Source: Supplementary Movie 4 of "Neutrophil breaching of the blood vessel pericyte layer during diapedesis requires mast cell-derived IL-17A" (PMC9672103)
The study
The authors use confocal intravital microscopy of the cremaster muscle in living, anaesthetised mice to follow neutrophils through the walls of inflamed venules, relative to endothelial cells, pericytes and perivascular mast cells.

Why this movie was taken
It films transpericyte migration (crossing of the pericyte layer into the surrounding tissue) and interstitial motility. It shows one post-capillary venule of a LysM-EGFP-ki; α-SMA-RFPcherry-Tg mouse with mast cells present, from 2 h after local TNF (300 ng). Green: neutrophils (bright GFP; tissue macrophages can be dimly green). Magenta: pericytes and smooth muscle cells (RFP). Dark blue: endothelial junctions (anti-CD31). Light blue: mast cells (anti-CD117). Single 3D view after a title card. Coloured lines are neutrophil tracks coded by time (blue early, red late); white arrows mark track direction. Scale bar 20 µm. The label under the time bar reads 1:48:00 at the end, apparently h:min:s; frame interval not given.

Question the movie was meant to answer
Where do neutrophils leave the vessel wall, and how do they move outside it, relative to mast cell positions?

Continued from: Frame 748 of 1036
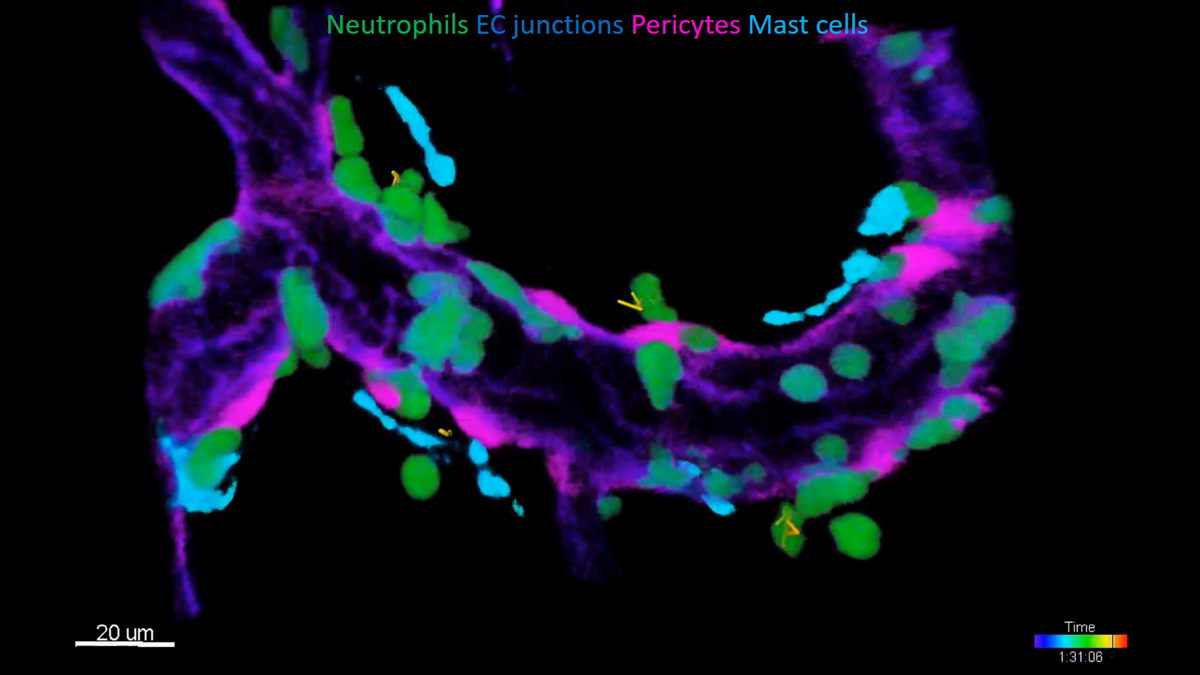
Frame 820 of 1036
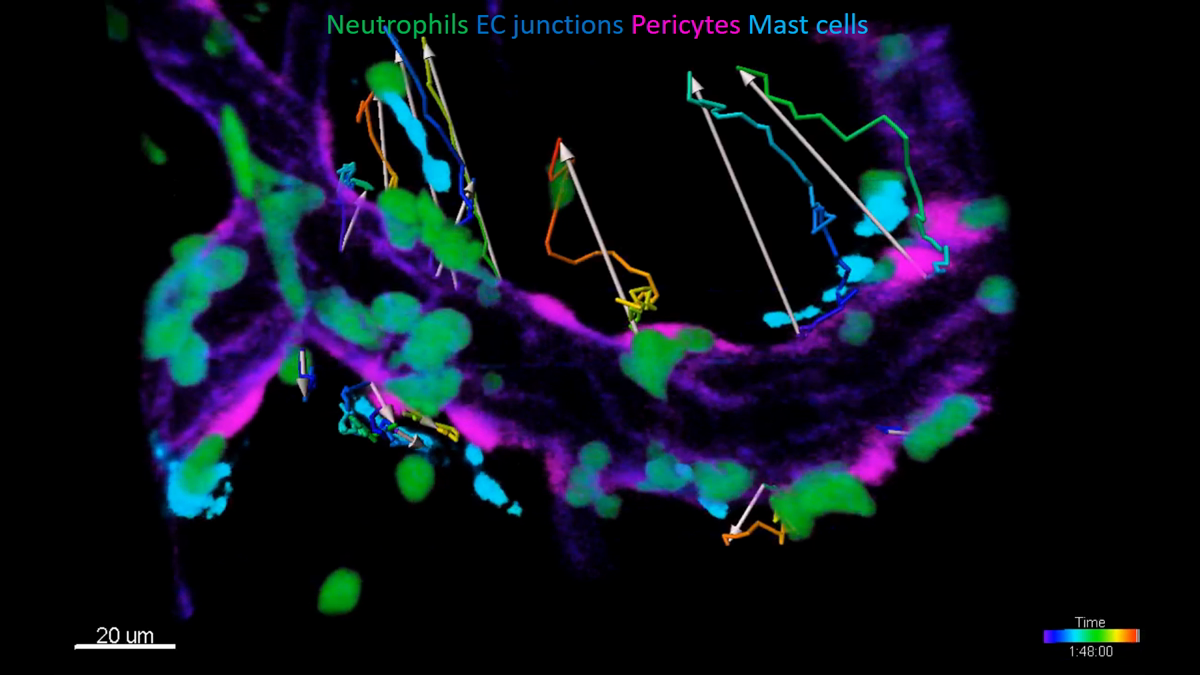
Neutrophils are still leaving this venule when recording ends at 1:48, and they pause both with and without a mast cell nearby. The mid-wall neutrophil, which dwelt at its exit with no mast cell adjacent, detaches by 1:34 and crawls roughly 40 µm at about 3 µm/min, turning once. Its hold was therefore temporary, perhaps slow rear release, and another neutrophil already fills the same opening. In contrast, a neutrophil leaving the row reaches the curved mast cell's far end by about 1:36 and stays there to the end, which fits local retention but does not prove it.

On the wall opposite, the neutrophil that had just emerged crawls about 10 µm toward the small mast cell, lies within about 3–4 µm of it from 1:34 to 1:38, then is lost against the wall. A nearby tissue neutrophil meets the cluster at the wall and merges with it by about 1:39, so not every cell outside moves away.

Inside the vessel, cells stretch across the junction and up a side branch, and neutrophils crowd there again. CD31, α-SMA and CD117 signals have all faded during recording, so the darker wall and slimmer mast cells are not evidence of opening or shrinkage.

The assembled tracks cluster near mast cells, but only selected cells were tracked. Net displacements are about 5–10 µm beside the elongated mast cell and 13 µm beside the small one, yet roughly 55 µm from the branch-side mast cell, up to about 50 µm near the curved one and 40 µm from the mid-wall. Nearness to a mast cell therefore does not fix how far a neutrophil travels.

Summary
TNF activates the venular endothelium, and in other work neutrophils then cross it, crawl beneath it and exit through pericyte gaps. Here, after 2 h of TNF, neutrophils already crowd the venule and some lie outside. Lumen and sub-endothelial space cannot be separated, so this movie mainly shows the later steps.

By about 7 min, a neutrophil bulges beside the elongated mast cell. At 13–15 min one exits through the far wall of the side branch. At 15–19 min, another passes the branch-side mast cell, pauses, then after 30 min crawls about 40 µm at 2–3 µm/min. A second exits on the other side of that mast cell at 41–49 min and reaches the edge of view by about 1:03 without a similar pause. Meanwhile, from 37 to 45 min, a neutrophil leaves at the junction's far corner. Near the curved mast cell, one exits around 1:03, hovers, then crawls along that cell and disappears by 1:20. At the mid-wall, with no adjacent mast cell, a neutrophil dwells at its exit, detaches by 1:34 and crawls away. Recording ends at 1:48 with neutrophils still at the wall.

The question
The movie answers this partly. Neutrophils leave at several discrete sites, and most tracked exits lie in the four areas the authors finally box as perivascular mast cell areas: around the curved, branch-side, elongated and small mast cells. Exit does not require a mast cell alongside: a mid-wall site more than 20 µm from any visible mast cell is used repeatedly (664, 748, 820), and untracked neutrophils exit on the branch's far wall (493) and at the junction's far corner (577). Outside, net displacements are about 5–10 µm beside the elongated mast cell and 13 µm at the small one, but up to about 50 µm near the curved mast cell, roughly 55 µm from the branch-side one and 40 µm from the mast-cell-free site (820). Mast cells may therefore favour exit or slow some cells locally, but neither attraction nor general retention is shown. Only selected cells were tracked, part of the vessel was probably not imaged, and CD117 signal fades. This movie has no mast cell-deficient comparison; in the paper's own such movie (Supplementary Movie 6), pericyte-layer exits are still marked, so their number and placement need counting across vessels.

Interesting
1. Some neutrophils pause just outside the pericytes on folded tracks, with or without an adjacent mast cell (493, 664, 748). Slow rear release or local searching could explain this. The pauses are fairly certain, their cause is not. Imaging the cell rear with labelled basement membrane, with integrin blockade, would separate these ideas.

2. Several long paths from different exits head into the tissue between the side branches (820), which could reflect a shared chemokine cue or tissue corridor. I have low to moderate confidence, because leaving one wall imposes an outward direction and tracks were selected. Tracking all cells, imaging collagen and blocking CXCR2 would test it.

3. Neutrophil crowding at the junction rises and falls several times and is high again near the end, while the load along the straight venule drops by about a third in the first 30 min (493, 820). Disturbed flow or strong adhesion might hold cells at the junction. The crowding is clear, the mechanism speculative. Flow measurement, ICAM-1 imaging and comparison of many junctions with straight segments would help.

